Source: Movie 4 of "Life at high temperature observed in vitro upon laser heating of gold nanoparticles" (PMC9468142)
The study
The authors heat a microscope's field of view with an 800 nm laser absorbed by a coverslip covered with gold nanoparticles, and film heat-loving microorganisms on it while the rest of the microscope stays at room temperature.

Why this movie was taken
It is a further experiment on how growth of Geobacillus stearothermophilus, a rod-shaped, motile, aerobic thermophilic bacterium, depends on temperature. Cells are in LB medium in a thin liquid layer (about 15 µm in this set-up) between two coverslips. There is no fluorescent label: the image is optical path difference (OPD, left colour bar, nm; darker means larger), measured by quantitative phase microscopy, and its integral over a cell gives dry mass. Overlaid contours are isotherms, labelled in °C (right colour bar, 35 to 70 °C), hottest near the centre. Single panel. The printed clock runs from 2 to 128 min, about 1 min per frame. Scale bar 20 µm. The exact laser profile and switch-on time for this movie are not stated.

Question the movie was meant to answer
How do the bacteria behave over time at different positions, and so different temperatures, in the heated field?

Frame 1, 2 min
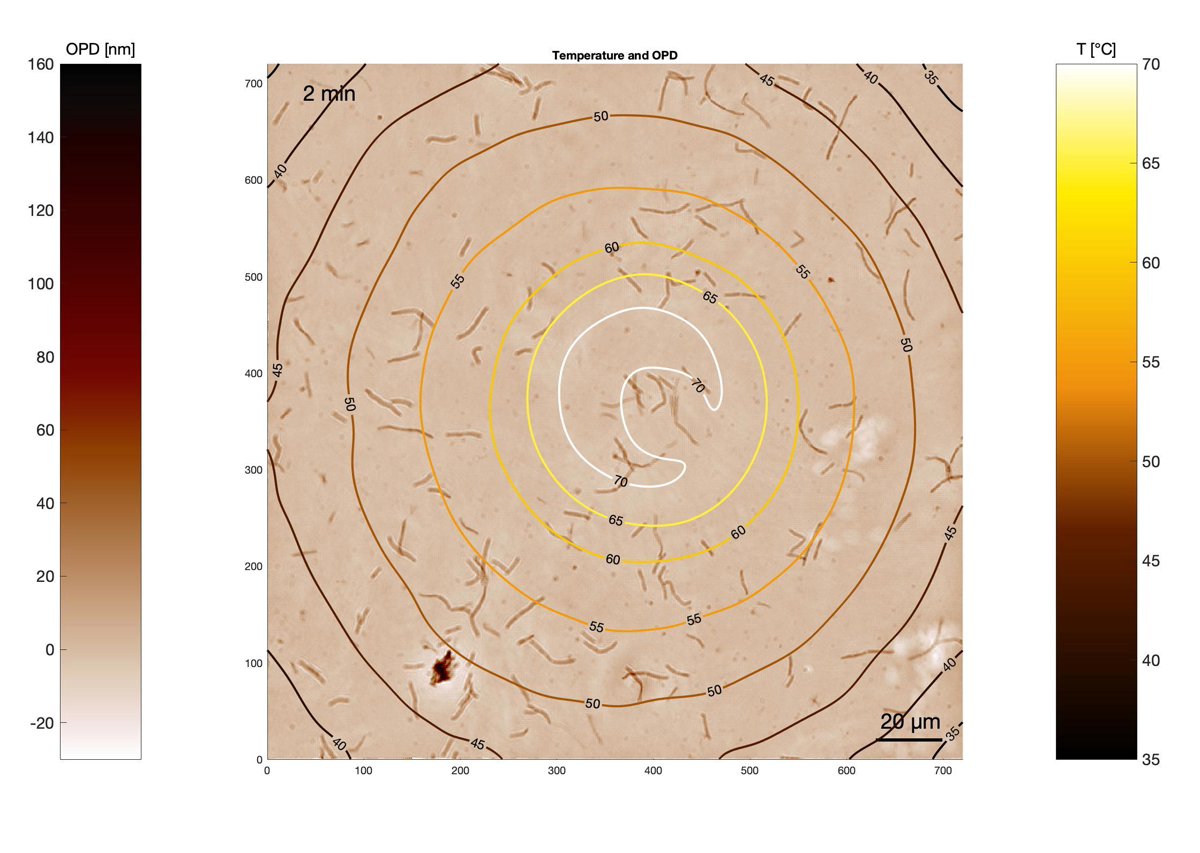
Each rod in this field is a *Geobacillus stearothermophilus* cell or a short chain of them, lying in a thin film of LB and facing its own local temperature. A rod grows by using nutrients and oxygen to build protein and extend its side wall, then divides across its middle, and daughters that stay attached form chains. Heat speeds these reactions until proteins, membrane or ribosomes begin to fail. In culture the genus grows fastest at roughly 55 to 65 °C [PMC5073258], so one field spans cool, favourable and near-lethal conditions, from about 35 °C at the corners to about 70 °C near the centre. Because the cells share one medium, the experiment asks how position in the gradient sets their growth, although swimmers can change position and dense growth could deplete oxygen.

At 2 min the population is sparse and still close to its starting state. Separate rods and short, sometimes bent chains, mostly several micrometres long, occur in every zone. They include a loose group at the hot centre, partly on the crescent above 70 °C and partly in its notch, just below 70 °C. Their OPD of a few tens of nanometres reflects dry mass denser than the medium. No zone yet holds a dense colony, so growth has not visibly sorted the field by temperature. One frame cannot show which cells are swimming, growing or already damaged, including those at the centre.

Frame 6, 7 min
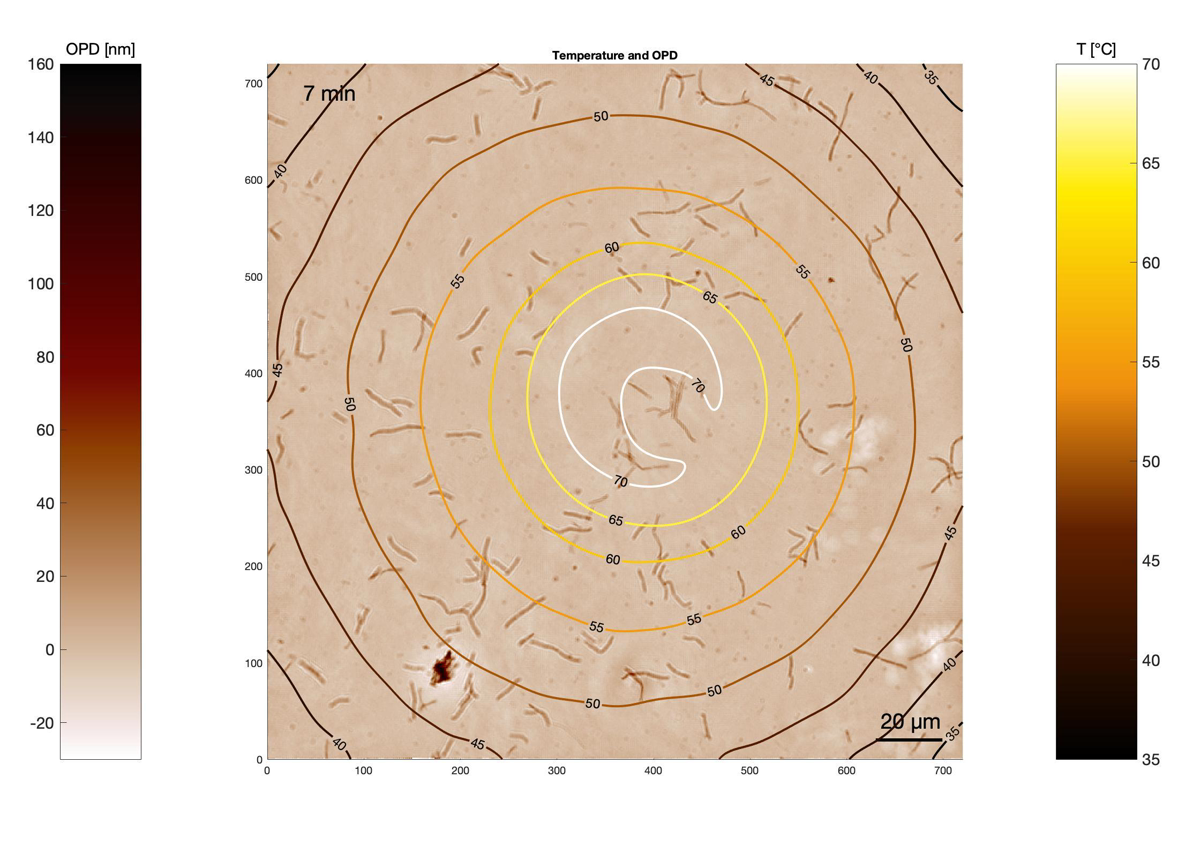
The population is still in an early phase, with no clear growth in any zone over these five minutes. Most rods between about 50 and 65 °C keep the same place, angle and nearly the same length, so they are probably resting on or stuck to a coverslip rather than swimming. Even a fast thermophile, doubling in perhaps 15 to 25 minutes, would lengthen by only about 15 to 25% here, which is hard to separate from bending and small shifts. Cells may also be in a short lag, readjusting ribosome and enzyme production to their new temperature.

The central cells are the most mobile of those on the glass. On and beside the crescent-shaped 70 °C contour, rods shift and turn from minute to minute, a few leave, and the rest draw into a looser, branched-looking group. Toward the cool margins some rods leave while others appear. Swimming, drift in the liquid or settling onto the surface could each explain this, so local changes in cell number do not yet measure division. The hottest cells remain intact in outline, which does not show whether they are alive.

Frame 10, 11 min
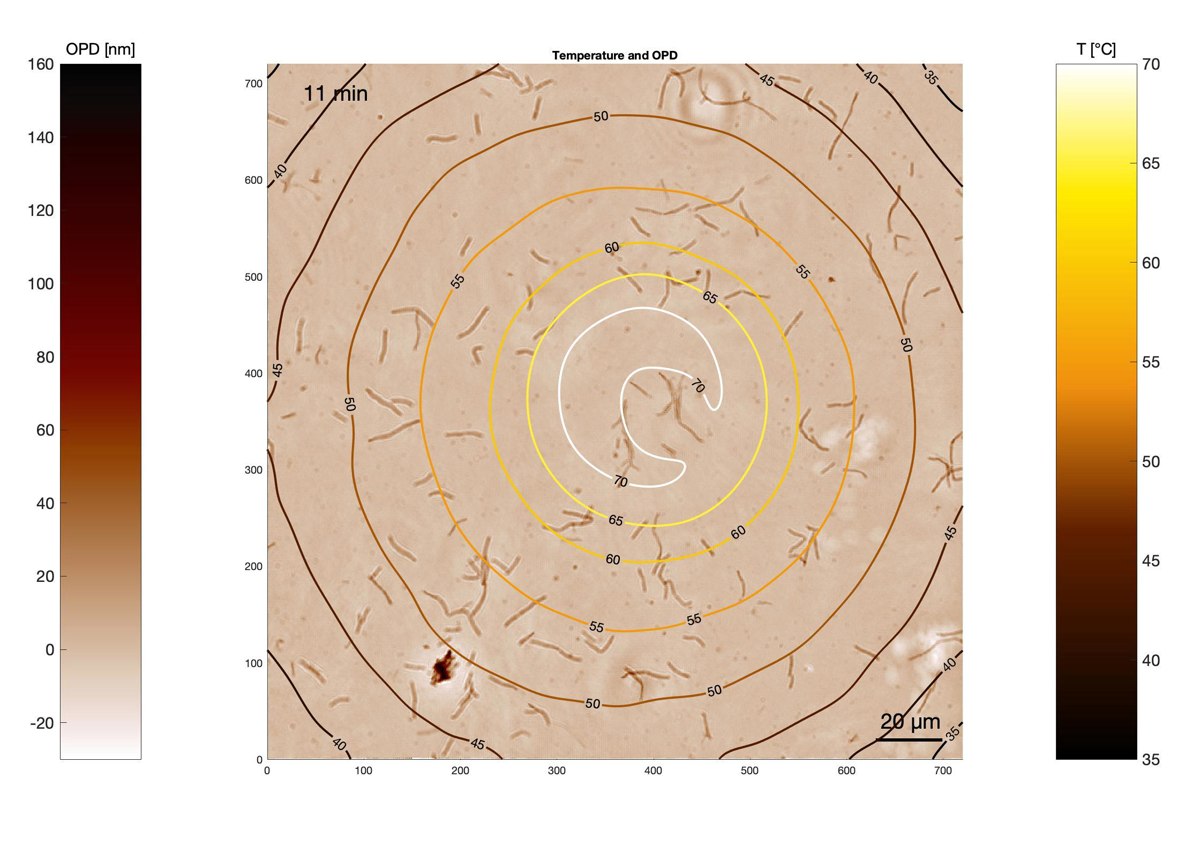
The cells at the hot centre stop moving. Until about 9 min roughly half of their combined outline changes each minute; by 11 min less than a fifth does. The last large event is a chain lying crosswise along the 70 °C contour, which swings by roughly a right angle between 9 and 10 min and then stays put. Heat may be stopping flagella and killing or arresting these cells, or they may simply have stuck firmly to the glass. Flagella, liquid flow or thermal jostling could have turned the chain, so the earlier turning does not prove they were alive.

Growth is still too small to show. From about 50 to 65 °C, most rods keep their position and almost their length over these four minutes, and no new constrictions or separating daughters can be made out. A long chain just outside the 55 °C contour swings several micrometres at its free end while its hotter end stays near the contour, so it is probably stuck to the glass at one pole. Near 45 °C, rods come and go from minute to minute, as expected for unattached cells that swim or drift.

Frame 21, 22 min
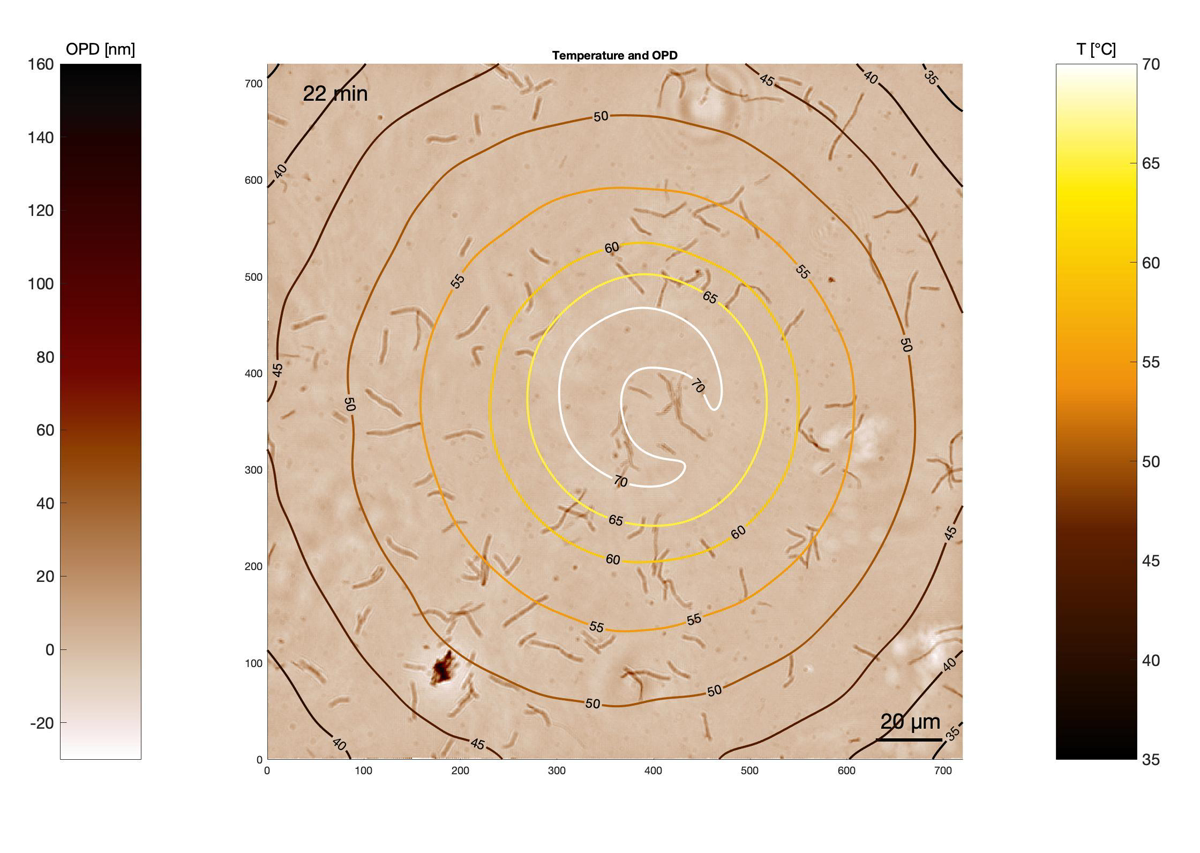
The cells between about 55 and 65 °C have started to grow. By 22 min the dry mass of cells on the glass is about a quarter above its early level both at 60 to 65 °C and at 55 to 60 °C. One isolated rod lying across the 65 °C contour can be followed throughout and lengthens from about 10 to 12 µm, so arriving swimmers are not the whole explanation. Any lag in the warm band was therefore short. The rise is still modest: doubling every 15 to 25 minutes from the first frame would have given 1.7 to 2.5 times the mass. Between 50 and 55 °C the mass is unchanged, so temperature already separates the zones.

Movement adds to the change in shape. Near the 65 °C contour, a compact bundle opens into a more spread, crossed cluster by about 16 min as loosely held rods pivot, and its rods also look longer by 22 min. Near 45 °C, cells still come and go. The central group, which turned so freely in the first minutes, stays still and keeps its outlines, without growth or gross lysis, so its viability remains unresolved.

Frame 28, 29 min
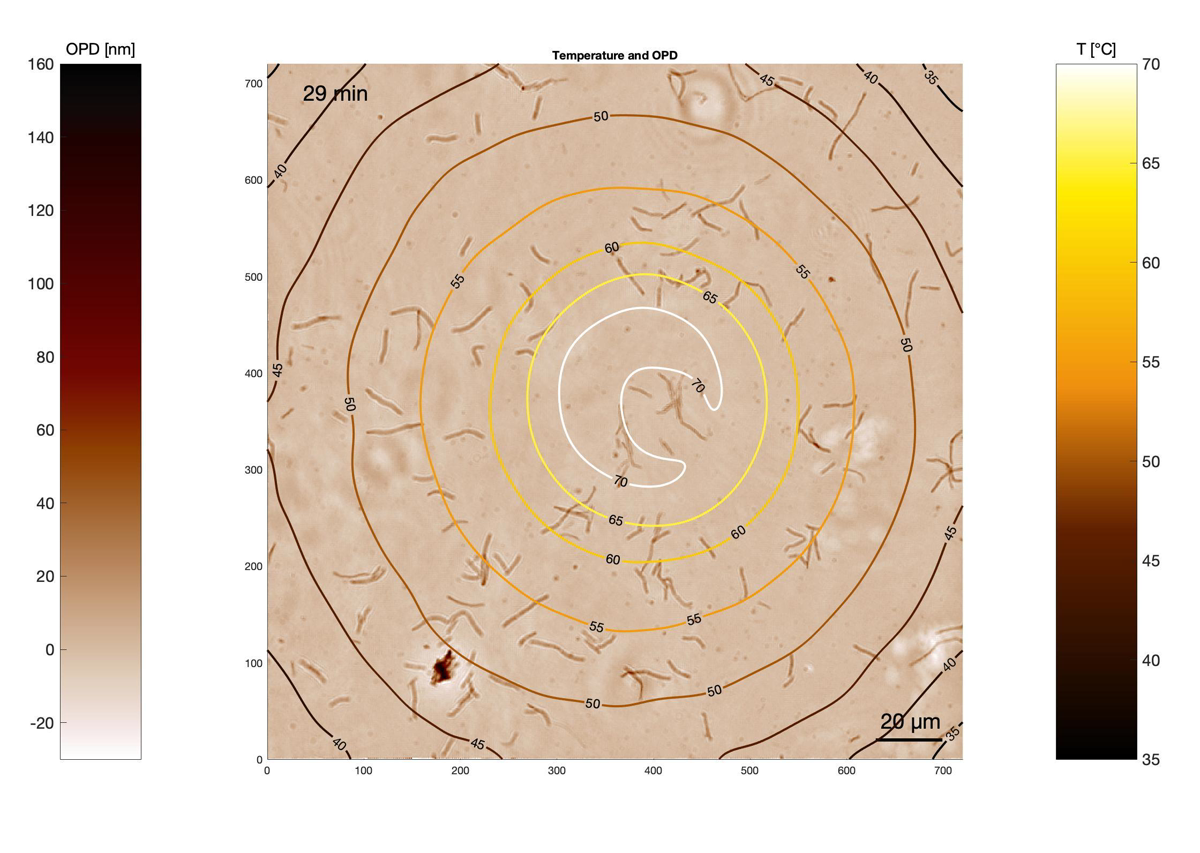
The warm cells keep growing, and the hotter band now pulls ahead. By 29 min the dry mass of cells on the glass is about 1.5 times its early level at 60 to 65 °C and about 1.35 times at 55 to 60 °C, while at 50 to 55 °C it has not changed. The rod lying across the 65 °C contour is now about a third longer than at the start, and short side pieces extend from chains near 60 °C. A common cause such as oxygen supply or handling cannot explain a difference that follows temperature, so faster reactions in warmer cells are the likelier reason, although each gain is small enough to pass for bending by eye.

Loosely held cells also change place. Between 45 and 50 °C, a rod changes angle and ends up in a longer, nearly straight line, but its outline varies between minutes, so pivoting or a second cell joining is likelier than rapid elongation. Diffuse rings that come and go between about 45 and 55 °C are probably cells passing out of focus, leaving an uncounted population in the liquid. The central group near 70 °C stays almost still and intact, consistent with arrested or dead cells.

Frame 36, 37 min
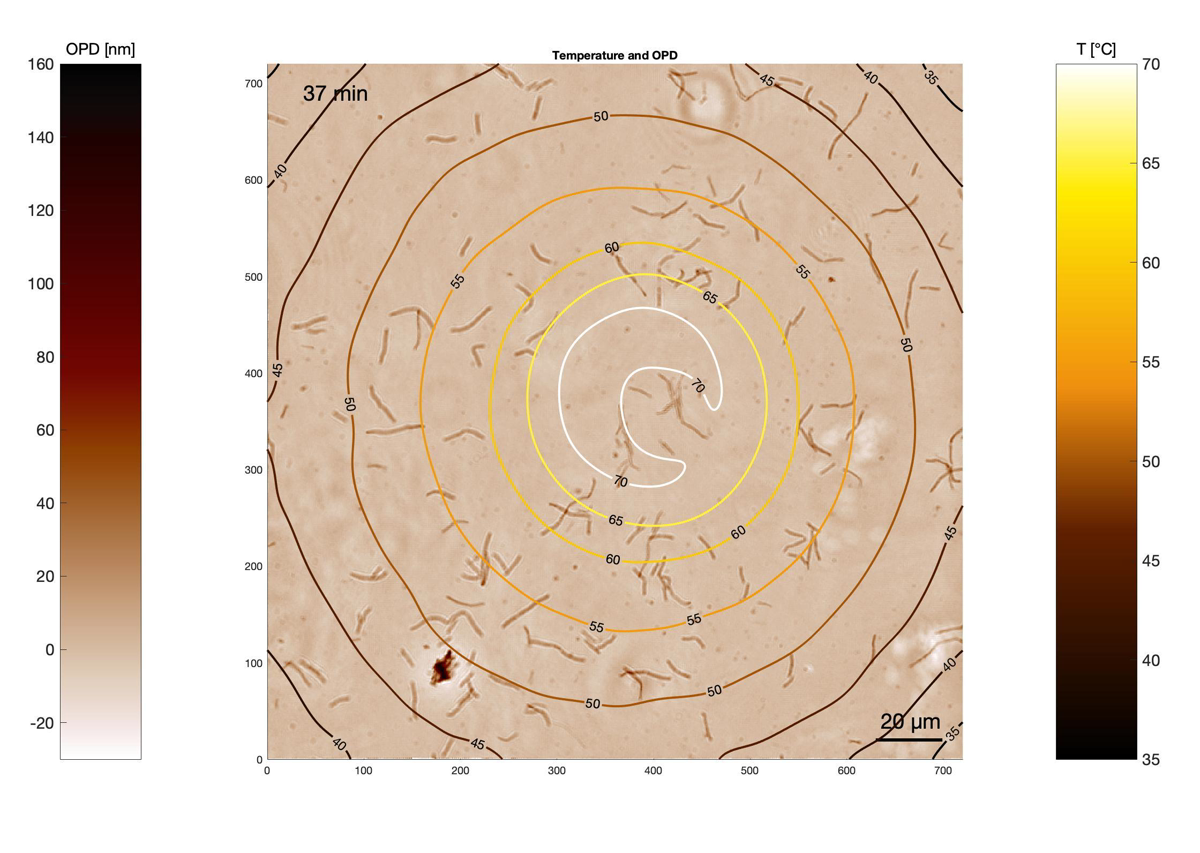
The cells at 60 to 65 °C have gained about 70% in dry mass since the first minutes, so their population on the glass is doubling about every 40 minutes. The rod across the 65 °C contour has gone from about 10 to 15 µm, and the hooked group near 65 °C is longer as well as more curled, so wall extension as well as bending shapes it. At 55 to 60 °C the gain is smaller, about 35%. Between 50 and 55 °C the mass is only a few percent above its start, within what arriving cells could add. Even the fastest band lags well behind a 15 to 25 minute doubling, for reasons the movie does not show.

The liquid population remains mobile. A diffuse ringed pattern between 50 and 55 °C shifts by nearly 20 µm along that band between 29 and 30 min, then is gone by 32 min, consistent with out-of-focus cells swimming or carried by flow. The central group near 70 °C barely moves and keeps its outlines, so neither recovery nor gross lysis is visible.

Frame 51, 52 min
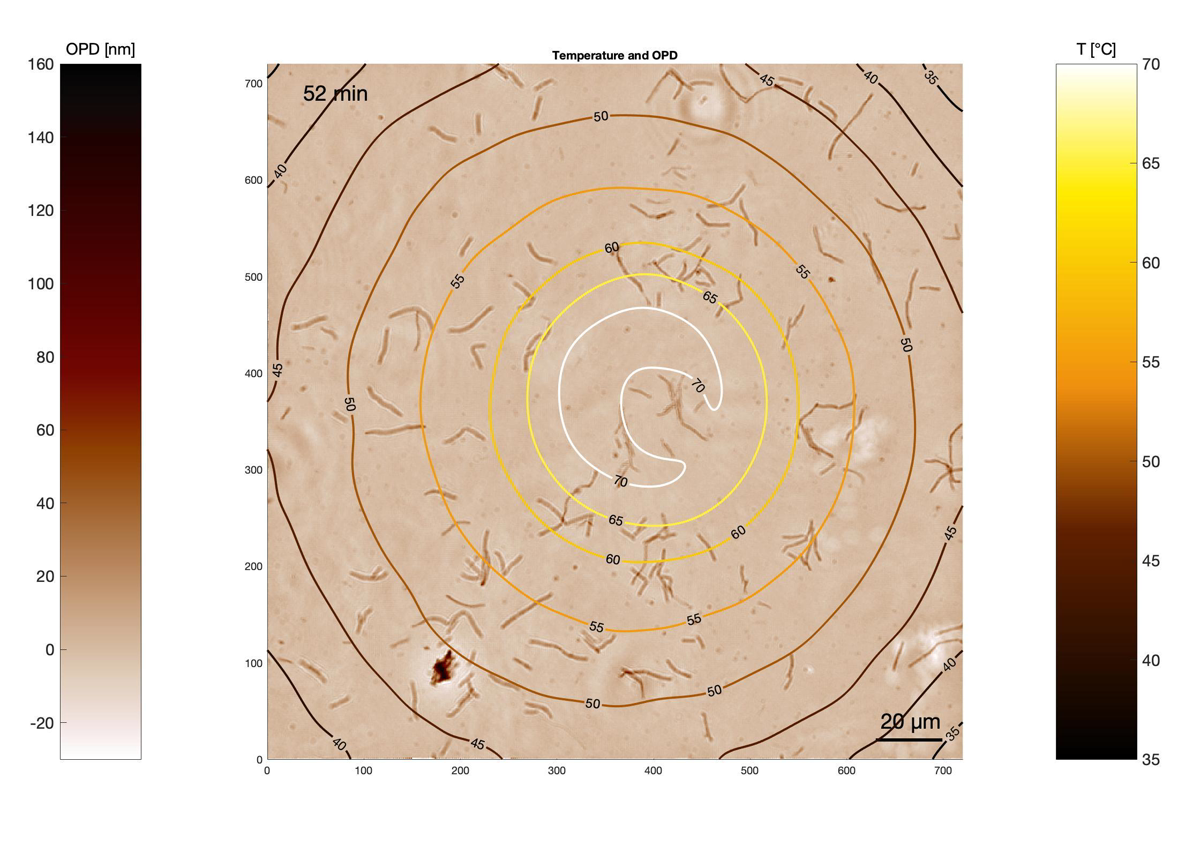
The cells in the warm band keep growing, and the gain is now plain to see. At 60 to 65 °C the dry mass of cells on the glass is a little over twice its early level, and at 55 to 60 °C about 1.5 times. Around the 60 and 65 °C contours, groups on several sides of the heated centre hold longer and more numerous rods. A short piece near 65 °C becomes a longer, bent filament that extends past this contour toward the hotter side, and a group between 55 and 60 °C gains an extended, angled chain. Because these gains build gradually and persist, side-wall extension and division into attached chains fit better than pivoting alone, although arriving swimmers may contribute.

Long rods and hooked chains between 50 and 55 °C barely change, and the mass there is only about 10% above its start. Growth rate therefore falls steeply from the 60 °C contour to the 55 °C contour and beyond, a distance of only some tens of micrometres through the same medium, which favours temperature over nutrient or oxygen supply as the main cause.

The central group near 70 °C remains still and intact. With neighbours growing, heat arrest or death there becomes likelier.

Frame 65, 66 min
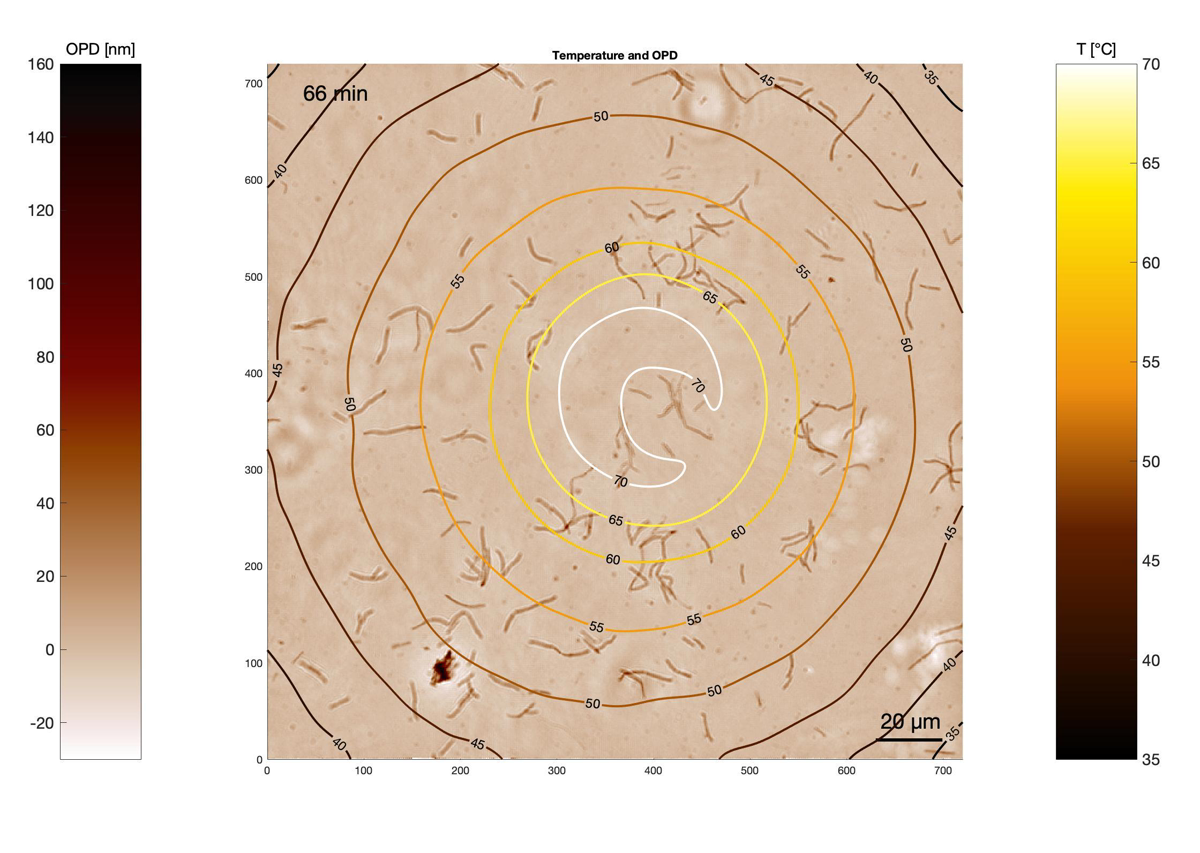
The cells at about 57 to 65 °C continue to grow, and the gain is clear in cells already attached there. At 60 to 65 °C the dry mass on the glass reaches about 2.6 times its early level and at 55 to 60 °C about 1.7 times. Between the 60 and 65 °C contours, the largest group becomes a denser tangle of longer, crossing chains that reaches the 65 °C contour, and smaller groups elsewhere around this ring also lengthen or fill in. The change is gradual and stays where cells were already present, so wall extension and division without separation probably explain it better than arriving swimmers. Dark spots where chains cross probably reflect overlap as much as added mass per cell.

One chain rooted in a tangle between 60 and 65 °C now reaches across the 65 °C contour almost to the 70 °C contour, so a filament can extend into hotter ground than its base. Rods and hooked chains at 50 to 55 °C remain nearly unchanged, which strengthens the case that local temperature sets growth rate. The central group near 70 °C neither lengthens nor breaks up, so arrest or death becomes more likely. Toward 45 to 50 °C, shifting diffuse rings show that some cells still move through the liquid.

